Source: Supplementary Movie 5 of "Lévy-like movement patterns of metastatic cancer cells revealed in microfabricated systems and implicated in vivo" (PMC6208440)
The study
The authors film cancer cells of higher and lower metastatic potential moving on narrow adhesive lines, where motion is essentially one-dimensional. They measure how long each cell keeps going in one direction before it reverses, and compare the movement patterns of the cell types.

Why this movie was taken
It is the example for B16-F1 mouse melanoma cells, the line classed as metastatic; a companion movie shows the related low-metastatic line B16-F0. The cells are untreated and no chemoattractant gradient is applied. Imaging is phase contrast with a 10x objective, with no fluorescent marker. Single panel: the bright horizontal band is the transparent glass track, 20 µm wide, coated with laminin or laminin 5 (which one is not stated for this movie); the dark areas above and below are gold coated to prevent cell adhesion. Frames are 3 min apart according to the methods, and the stated movie length is 13 h (260 frames). No clock or scale bar is visible in the first and last frames.

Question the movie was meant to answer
How does a B16-F1 cell move along the track over many hours, and how often and when does it change direction?

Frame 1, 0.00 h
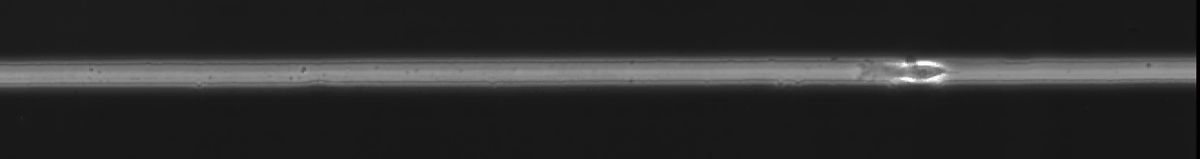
A single B16-F1 melanoma cell is attached to a 20 µm laminin-coated track, with gold on both sides denying it adhesion, so it can only advance, pause or reverse. In migrating cells generally, Rac- and Arp2/3-driven actin polymerisation pushes out a lamellipodium at the front, integrins grip the laminin (probably α6β1 or α3β1 here), and RhoA-driven myosin II contraction pulls in the rear. Each end of a confined cell can potentially become a front, so direction depends on which end holds the dominant protrusion. With no chemoattractant, any reversal should come mainly from the cell's own polarity machinery, and the movie tests how long one polarity lasts.

The cell already looks polarised. Its thick body, bright in phase contrast, is drawn out along the track and tapers to a point at one end, as a retracting rear often does. At the other end, facing the longer open stretch, a thin, low-contrast, uneven sheet spreads over the laminin and is probably a lamellipodium. I would guess it is set to move that way, but one frame cannot show motion, and the thin sheet could instead be a spread trailing edge. No other cell is visible on this stretch, so contact with a neighbour is not steering it at this point.

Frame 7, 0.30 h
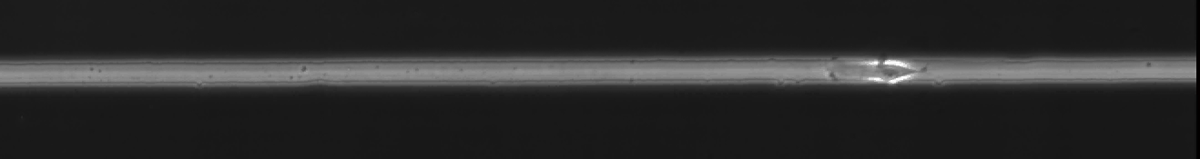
The B16-F1 cell is crawling persistently toward the longer open stretch, so the thin sheet is its lamellipodium and the tapered end is its rear, as guessed from the first frame. The cell body advances rather more than one track width (about 23 µm) in 18 minutes, or about 1.3 µm/min, without a pause or reversal.

The ends are not perfectly in step. The body and rear move steadily from the start, while the leading edge gains only a few micrometres in the first half and roughly 15 µm in the second. By the end the front has a clearer, rounded margin, and the rear has been drawn into a thin tail with a small dark tip. Probably actin polymerisation and new laminin adhesions ahead now outpace release behind, with the tail stretched between the contracting body and a lingering rear adhesion. Its detachment would let the rear catch up. No competing lamellipodium is visible at the rear, which fits a single stable front.

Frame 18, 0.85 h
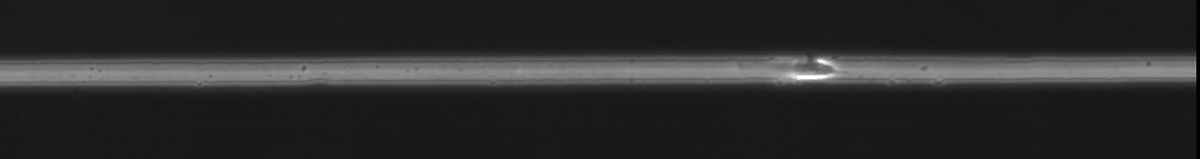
The B16-F1 cell keeps one polarity and speeds up: its body travels roughly 57 µm in 33 minutes, about 1.7 µm/min, with no reversal. The thin tail does not linger: it shortens to a fine point 10-15 µm long that still trails the body at 0.85 h and moves with it. Rear adhesions are therefore probably letting go continuously under myosin II contraction, with no sudden recoil. The dark tip I assigned to the tail stays in place as the cell leaves, so it is a mark on the track or shed material, not an attached tail end.

The front advances less evenly than the body. The faint lamellipodium extends quickly until about 0.50 h, then gains little until about 0.65 h while the thick body moves into it and the cell shortens, and has extended again by 0.75 h. Contraction and adhesion turnover can thus carry the body forward while protrusion rests, without the rear forming a rival front.

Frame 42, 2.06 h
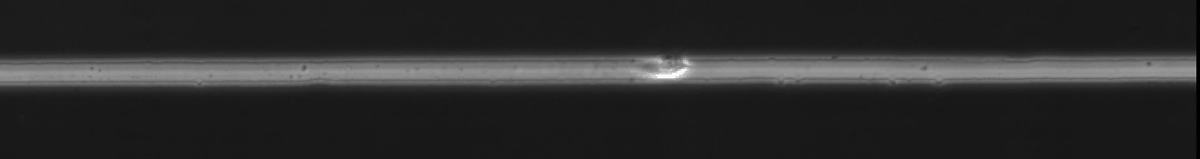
The B16-F1 cell keeps the same polarity and extends its unbroken run to about two hours, with its body advancing roughly 110 µm in 73 minutes. Its speed changes along the way: about 1.8 µm/min until 1.46 h, then closer to 1.2 µm/min, with the rear slowing most in the last 12 minutes. The faint leading sheet still lies ahead of the body, so slowing has not brought loss of the front.

The cell's shape shifts along with its speed. It is spindle-like with a pointed rear at 1.05 h, but the rear is rounded and blunt from about 1.66 h. A dark lump travels with the body at the track edge where one was already visible in the first frame, and from about 1.66 h it bulges out over the gold. It may be thick cytoplasm, a large vesicle or a particle carried on the cell surface. Rear release may have become less efficient, or protrusion weaker; phase contrast cannot separate these. No rival lamellipodium appears at the rear, so this is a change of speed within one polarity state, not evidence of a coming reversal.

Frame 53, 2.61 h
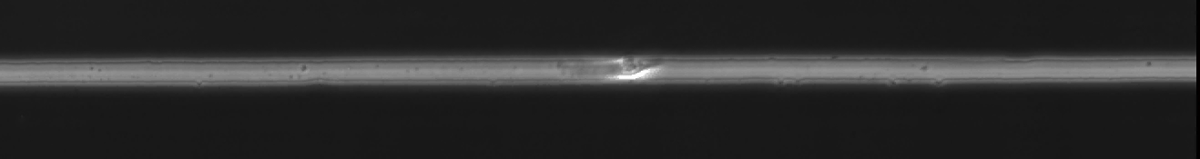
The B16-F1 cell keeps its original polarity and extends its run to about 2.6 h, but it has slowed again: the body advances roughly 30 µm in 33 minutes, about 0.9 µm/min, with no pause. The rear edge gains only about 20-25 µm, so the cell lengthens.

The front looks active despite the slower pace. From about 2.26 h the leading sheet is easier to see as a dark, uneven patch well ahead of the body, and by 2.61 h it reaches farther along the laminin, probably as a spread or ruffled lamellipodium. Meanwhile the rear changes from blunt to drawn out: its bright corner fades by about 2.5 h, and the cell then tapers to a point along one track edge. Probably the body is being pulled forward against lingering rear adhesions, so rear release may be limiting speed, though traction is not visible here. A pointed rear also accompanied fast movement earlier, so its shape alone does not predict speed. No rival front appears there.

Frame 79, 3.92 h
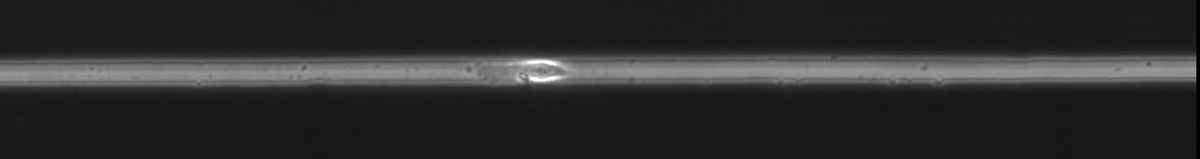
The B16-F1 cell keeps its original polarity, so the unbroken run now reaches about 3.9 h. Its body advances roughly 70 µm in 79 minutes, about 0.9 µm/min, with slight acceleration after the first part: the slowdown was not the start of a reversal.

The front again works in bursts. The faint leading sheet gains ground until about 3.26 h, then lags as the body closes on it and is short and compact at 3.71 h. By 3.92 h it has pushed out well over a track width ahead of the body, probably through renewed actin polymerisation and laminin adhesion. The repeat makes the earlier front stall more credible.

The rear, drawn along one track edge at 2.61 h, becomes a centred, symmetric point as the body forms a thicker, bright-edged spindle. Lingering side adhesions have probably released, with contraction gathering the body. The dark lump probably changes sides: granular material lies over the front of the body at 2.7-3.1 h, and from about 3.2 h a small dark structure projects at the opposite edge. It may be a membrane fold, a vesicle or a particle carried across the cell. No rival front appears.

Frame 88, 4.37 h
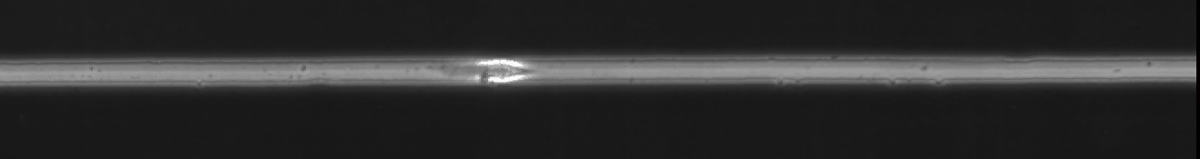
The B16-F1 cell keeps its polarity, taking the unbroken run to about 4.4 h, and it speeds up slightly: its body advances roughly 30 µm in 27 minutes, about 1.1 µm/min, without a pause.

The burst that began by 3.92 h continues. The leading sheet, with dark, ruffle-like patches at its tip, gains about 30 µm by 4.22 h, then appears to stall and fade while the body keeps closing on it. This third protrude-then-catch-up sequence suggests a front that works in bursts while translocation of the body stays steady. The rear remains a sharp, centred point advancing at nearly the body's pace, so adhesion release there is probably keeping up with contraction.

The dark structure beside the body rides at its front shoulder and changes from ring-like to compact, then lies across the cell as a short bar by 4.37 h. A fold or large vesicle could deform this way, but an irregular particle or cell fragment tumbling on the surface could look the same. No rival front appears at the rear.

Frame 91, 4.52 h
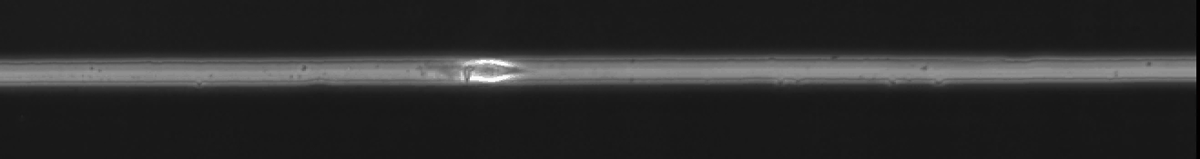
The B16-F1 cell keeps its polarity, taking the unbroken run to about 4.5 h. Its body advances roughly 8-10 µm in 9 minutes, about 1 µm/min, essentially the earlier pace. The front shoulder and the tapered rear advance by nearly equal amounts, so the body keeps its length and rear release is probably still matching forward pull.

The stall at the front was short: the leading sheet, faint at 4.37 h, becomes darker and more textured and gains perhaps 10 µm by 4.52 h. Actin-driven protrusion, possibly with ruffling, has probably resumed at the existing front, although the low-contrast edge limits that measurement.

The dark structure at the front shoulder changes from a compact bar to a curved, hooked outline with a paler interior, while keeping up with or slightly outpacing the body. It may be a membrane fold, a vesicle or a carried fragment seen from a new angle; phase contrast cannot settle its identity. The rear shows no rival protrusion.

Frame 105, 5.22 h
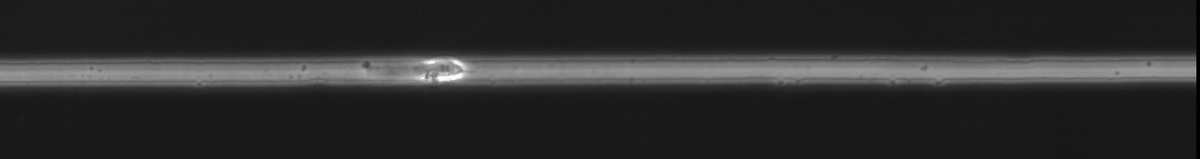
The B16-F1 cell keeps its polarity, taking the unbroken run to about 5.2 h. Its body advances roughly 35 µm in 42 minutes, about 0.9 µm/min, but the rear moves in two phases. Until about 4.87 h the thin tail lags, advancing only some 10 µm. It then shortens quickly, covering roughly 35 µm by 5.22 h and leaving a short, blunter rear. Lingering rear adhesions have probably released, letting myosin II contraction pull in the tail; this supports rear release as an intermittent brake.

The front keeps advancing at about 1 µm/min throughout, so this time protrusion does not stall while the rear catches up. Its tip gathers into a compact dark spot by 5.22 h that has advanced with the edge, probably a thick ruffle, though a particle picked up there is possible.

The dark shoulder structure shifts toward one track edge and breaks into granular patches, consistent with a deformable fold or vesicles. No rival front appears.

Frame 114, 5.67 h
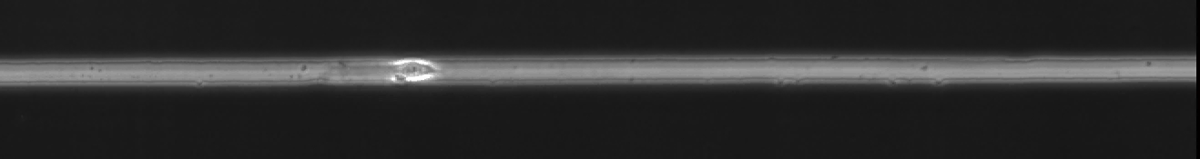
The B16-F1 cell keeps its polarity, taking the unbroken run to about 5.7 h. Its body advances roughly 20 µm in 27 minutes, about 0.8 µm/min, without a pause. The rear moves fastest at first and the body rounds into a compact oval by 5.37 h, probably finishing the tail retraction. The rear then slows slightly and is drawn into a point again by 5.62 h, as expected if forward pull is again stretching the cell against remaining rear adhesions.

The leading sheet probably gains more ground than the body, about 30 µm, mostly after 5.42 h, though its edge is faint. Its dark tip spot disperses by 5.37 h, a patch reappears farther forward at 5.52 h, and this too spreads out. Such turnover favours transient actin ruffles over the picked-up particle I allowed for earlier. The granular patches at the front shoulder gather into one cluster that travels with the body. No rival front appears at the rear.

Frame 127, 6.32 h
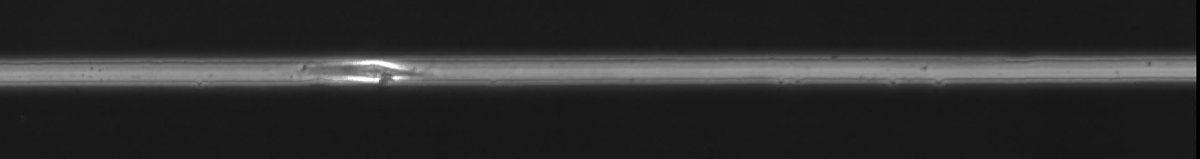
The B16-F1 cell slows and shows the first sign that its single-front polarity is being challenged. Its body still advances along the original direction, but its pace falls from about 0.9 µm/min until 6.02 h to roughly 0.5 µm/min afterwards. The front does not share this slowdown: the leading sheet reaches a dark track mark at about 6.12 h, passes it, and by 6.27 h a thin strand lies some 15-20 µm beyond, so the mark is no lasting barrier.

The rear changes most. It follows the body as a tapered point until about 6.02 h, becomes blunt and stops by 6.12 h, then from about 6.2 h extends a thin, textured process roughly 15 µm backward over laminin the cell had just left. Stretching of a stuck tail would not move its tip backward, so this is probably new protrusion, perhaps local Rac-driven actin assembly as rear contractility weakens. The cell is now long, with both ends extending at once, and opposed traction may be what slows the body. The shoulder cluster stops while the body slides past it. This is not yet a reversal, because the body has not turned back.

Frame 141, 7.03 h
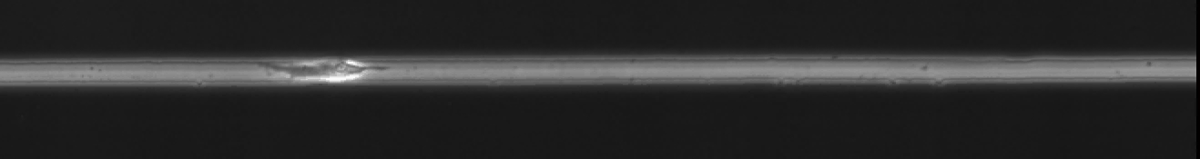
The B16-F1 cell resolves its polarity conflict in favour of the original front, so the unbroken run now reaches about 7.0 h. The backward process at the rear gains perhaps another 5-10 µm and holds a forked, shifting tip until about 6.58 h. It then withdraws, becomes a thin tail by 6.93 h, and shortens by roughly 20 µm by 7.03 h. Probably local actin assembly there failed to stabilise, and myosin II contraction pulled it in once its adhesions weakened.

The original front keeps its lead but creeps: it lies about 20-25 µm past the dark track mark by 6.42 h and gains only some 15 µm more by 7.03 h. The body also creeps, at about 0.55 µm/min, until 6.68 h, then reaches roughly 1 µm/min as the rear retracts, which fits relief of a rear brake.

The shoulder cluster, now behind the body's centre, rounds up and projects over the gold, moves forward again after 6.58 h, and disappears from that edge by 6.88 h. A bright, ring-like structure then lies over the rear of the body, so the cluster has probably moved across the cell, on its surface or inside it, though detachment is not excluded.

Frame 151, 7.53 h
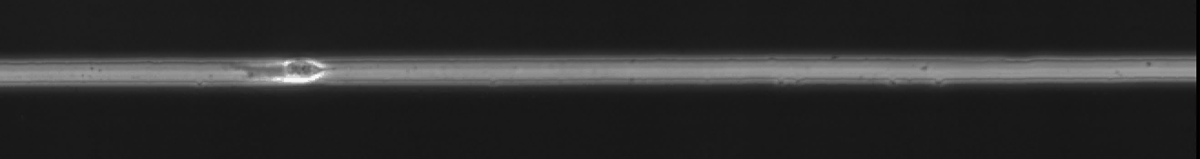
The B16-F1 cell keeps its polarity after the failed rear protrusion, taking the unbroken run to about 7.5 h. Its body advances roughly 27 µm in 30 minutes, about 0.9 µm/min, fairly steadily, and the leading sheet gains about as much, changing from a forked margin to a dark, probably ruffled tip, then a fainter edge.

The tail retracts in two steps. It shortens by about 18 µm by 7.13 h, holds almost still until 7.38 h as the body moves on and stretches it into a thin thread, then draws in by about 25 µm by 7.53 h. Rear adhesions have probably held and then failed again under myosin II pull, leaving a compact, bright-edged body with a short point behind.

The dark cluster has probably not detached, as I allowed earlier: a similar lump emerges at the opposite edge of the body by 7.08-7.13 h, travels with it, and by 7.53 h sits over the body just ahead of a granular region that is probably the nucleus. Crossing from one side to the other suits a particle or vesicle moving over or through the cell better than pigment fixed near the nucleus.

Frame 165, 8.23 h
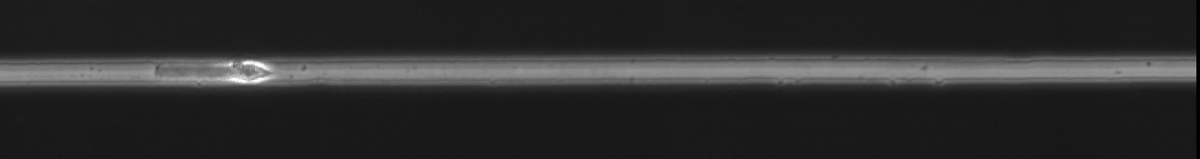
The B16-F1 cell keeps its polarity, taking the unbroken run to about 8.2 h, and its front now outpaces its body. The body advances roughly 40 µm in 42 minutes, about 1 µm/min, fastest between 7.78 and 7.98 h. The leading sheet gains about 55 µm and lengthens ahead of the body; its dark, probably ruffled tip at 7.78-7.88 h gives way to a blunt margin spanning much of the track by 8.23 h. Probably ruffling has settled into broader actin-driven protrusion held by new laminin adhesions.

The rear stays a short point and keeps pace, with no thread forming, so its adhesions are probably releasing more smoothly than before. No rival front appears there. A dark spot left as the rear passes lies where the track mark was met earlier, so it is that mark and not shed material.

The dark lump separates from the granular centre of the body, which is probably the nucleus, and takes up position at the front shoulder, where it travels with the body as a mobile vesicle, fold or carried particle would.

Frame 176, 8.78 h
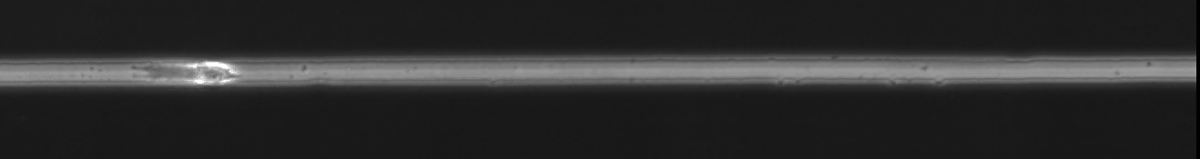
The B16-F1 cell keeps its polarity, taking the unbroken run to about 8.8 h. Its body advances roughly 28 µm in 33 minutes, about 0.85 µm/min and fairly steadily, while the front again works in stall and burst. The leading sheet gains only some 5 µm until 8.58 h, so the body closes on it, then about 13 µm by 8.78 h. Its blunt margin is lost by 8.43 h, and the new advance is narrower, dark and textured, leaning toward one track edge. Broad protrusion has therefore not settled in, as I suggested earlier. Probably actin assembly paused, then resumed over part of the front, while existing adhesions and myosin II contraction kept the body moving.

The rear keeps pace as a short point, without a long thread or rival front, so adhesion release is probably still smooth. The shoulder lump becomes hard to separate from the granular front of the body at about 8.4 h, and a narrow dark bar marks the same shoulder by 8.73 h. It has probably moved slightly over the body rather than dispersed, which leaves its identity open.

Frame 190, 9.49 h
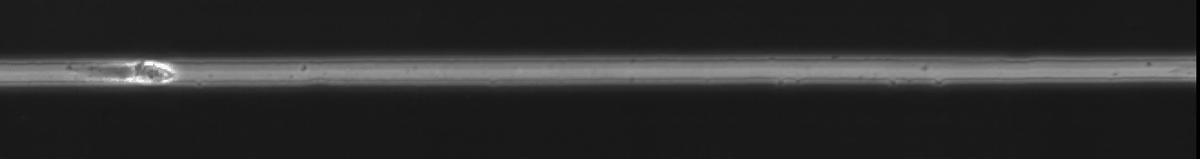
The B16-F1 cell keeps its polarity, taking the unbroken run to about 9.5 h, but the smooth rear release I inferred earlier gives way to another hold-and-release cycle. Its body advances roughly 48 µm in 42 minutes, about 1.1 µm/min, while the tail tip gains only a few micrometres between 9.03 and 9.24 h and is stretched into a thin point. The tail then retracts by some 30 µm by 9.49 h, leaving a compact, blunter rear. Probably lingering adhesions gave way under myosin II pull.

The front advances about 50 µm, fastest between 9.24 and 9.39 h as the tail lets go, with dark, probably ruffled material at its tip. Falling rear resistance may have aided protrusion, but timing alone cannot show that. The dark shoulder lump grows conspicuous again and travels with the body.

From about 9.0 h, a changing, textured structure appears at the opposite end of the visible track, probably another cell's edge. At over 700 µm away, it cannot be steering this cell by contact.

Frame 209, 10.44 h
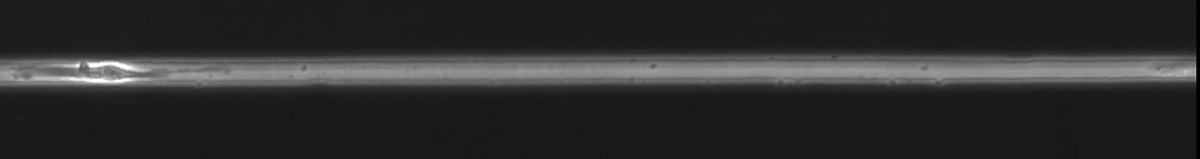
The B16-F1 cell's polarity is challenged again, more strongly than at 6.3 h, as it protrudes at both ends. The body still advances the original way, about 35 µm in 57 minutes, but slows to roughly 0.6 µm/min. The front stalls until 9.64 h, then gains some 40 µm with dark, probably ruffled material at its tip, slowing near the end of the visible track.

Meanwhile, the compact rear sharpens by 9.64 h, then sends a thin process roughly 40 µm backward over laminin the cell had vacated. Its faint tip almost stops after 10.14 h. Backward growth rules out simple tail stretching, so this is probably actin-driven protrusion on new adhesions, competing with the front. The cell roughly doubles in length, and opposing traction may explain the slow body, which has not reversed.

The dark shoulder lump still travels with the cell, slightly outpacing the body's centre. The distant structure now has a bright halo, supporting another cell, still too far away for contact.

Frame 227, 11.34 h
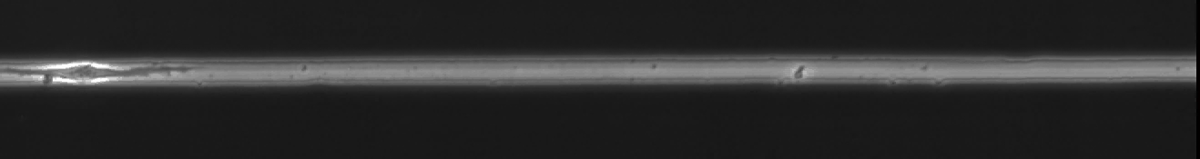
The B16-F1 cell withdraws its second rear protrusion, as it did the first, but this time its body does not speed up. The body moves about 12 µm the original way until 10.74 h, then creeps some 5-7 µm and has nearly stopped by 11.19 h, without a clear turn back. The unbroken run therefore reaches about 11.2 h and ends in a near-stall.

The rear process holds its length until about 11.04 h, when it is a thin thread with a dark knot along it. It then becomes branched and shortens by roughly 30 µm. Its adhesions have probably failed under myosin II pull, with membrane bunching as it retracts. Relief of rear resistance earlier came with acceleration. Here the part of the cell ahead of the body narrows from a broad sheet at 10.74 h to a thin strand by about 11.0 h, so weak front traction may be limiting the body, although the leading tip lies beyond the visible track.

The shoulder lump crosses from one edge of the cell to the other between 10.5 and 11.0 h, appearing as a ring over the cell, then stops with the body; it may be a vesicle or a particle carried on the surface. The distant cell leaves view at about 11.05 h, while a small ring-like object appears more than 500 µm away, probably settled from the medium and too far to touch this cell.

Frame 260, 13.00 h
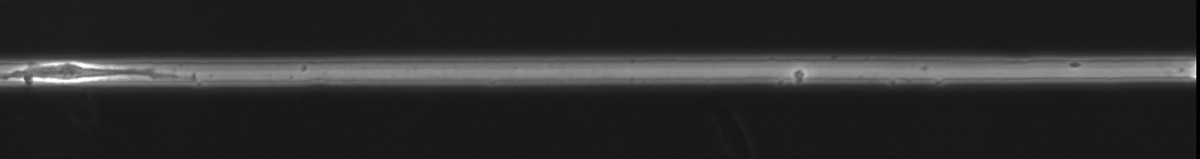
The B16-F1 cell stalls, hesitates, then resumes its original direction, so the movie ends at 13.00 h without a sustained reversal. The nuclear region shifts backward about 5-7 µm, mostly between 11.6 and 12.1 h, while the dark lump beside it barely moves. The strand ahead of the body stays thin, so the front is probably weak and the nucleus and cytoplasm are probably repositioning within an anchored cell. From about 12.35 h the visible leading part thickens again with dark, textured patches, and nucleus and lump then advance about 15-20 µm, mostly after 12.45 h.

The rear does not simply shorten. After drawing in until about 11.55 h it sends out a fine tip that reaches roughly 10 µm farther back by 11.7-11.85 h, then retracts abruptly by some 30 µm between 11.90 and 12.10 h, leaving a dark knob, probably bunched membrane. A frayed process then grows backward about 25 µm by 12.55 h, changes shape at its tip, and is still extending at the end, some 40 µm beyond the retracted position. Yet the body moves away from it, so the original front, largely out of view, probably still dominates traction.

Over more than 600 µm of travel, this cell changes speed and repeatedly forms rear protrusions without turning round. A bright edge, probably another cell, appears at the far end, too distant for contact. One cell cannot establish how often B16-F1 cells reverse.

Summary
A cell on a narrow adhesive track moves by protruding a front, gripping the laminin, contracting and releasing its rear; in migrating cells generally, actin polymerisation, integrins and myosin II do this work. This B16-F1 cell kept one dominant direction throughout, carrying its body about 650 µm in 13 h. It moved fastest early, averaging about 1.2 µm/min to 3.92 h and peaking near 1.8 µm/min. Its lamellipodium often advanced in bursts, and its rear alternated between following smoothly and stretching into a tail that then retracted (clearest at 4.5-5.2, 7.1-7.5 and 9.0-9.5 h), probably as adhesions failed.

Its polarity was challenged three times. A rear protrusion grew at 6.2-6.3 h while the front also kept extending, held until about 6.6 h and withdrew by 7.03 h, after which the body sped up. A longer one, about 40 µm, grew by 10.44 h and retracted from about 11 h, while the leading part of the cell thinned to a strand and the body nearly stopped. After a brief re-extension of the rear, an abrupt rear retraction and a backward shift of the nucleus by 5-7 µm (11.6-12.1 h), the body resumed its original direction while a third process grew backward, still extending at the end.

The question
The movie answers this clearly for this cell but only partly for B16-F1 cells. The cell migrated persistently one way and made no sustained reversal in 13 h. The frames at 0.00, 3.92, 5.67 and 8.78 h show its body progressively farther along the track, with the tapered rear behind; at 13.00 h it is farther still but elongated, with a process trailing behind. The only clear backward movement, at 11.6-12.1 h, is about 5-7 µm at the nucleus and somewhat more for the outline of the body, so whether it counts as a reversal depends on the threshold. The run is at least about 11 h, or 13 h if that shift is ignored. In the companion B16-F0 movie, two cells switch direction far more often: counting body-outline shifts of about 10 µm or more, one turns about seven times with almost no net travel, and the other at least four times before partly leaving view. By the same count this cell shows a single late back-and-forth. The contrast fits the movie's purpose, but three cells cannot give reversal frequencies.

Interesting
First, rear protrusions formed and withdrew without turning the cell. Front dominance, or a rear that resists new fronts, may suppress a rival. In neutrophil-like cells in channels, RhoA/ROCK/myosin II makes a strong rear refractory, while weakly polarised, slower cells are easier to reverse (PMC8595366). I am confident of the events, less so of the mechanism here. Rac and RhoA biosensors would show whether rear Rac rises, and local photoactivation of Rac at the rear could find the threshold for reversal.

Second, front bursts and tail retraction were often out of step. Rear adhesion may act as an intermittent brake, although at 11 h withdrawal brought no acceleration, perhaps because the front was weak. Another line, MDA-MB-231, is reported to show oscillations at its back when moving, with periods of 10-60 min (PMC11062138). My confidence is moderate. Fluorescent paxillin with traction microscopy, plus mild myosin II or integrin inhibition, would test whether adhesion loss precedes retraction.

Third, rear protrusions came with slow movement. Speed fell to about 0.5 µm/min as the first appeared, recovered to about 1.1 µm/min by 8.8-9.5 h, then averaged only about 0.3 µm/min after 9.5 h, when the other two formed. Faster cells are generally more persistent (PMC11062138), but here opposed traction from a second protrusion could itself cause the slowing. Ageing polarity, cell-cycle stage, light damage or an unseen obstacle ahead could also explain the late phase; my confidence in any one is low. A wider field, a FUCCI reporter and reduced illumination would separate them.

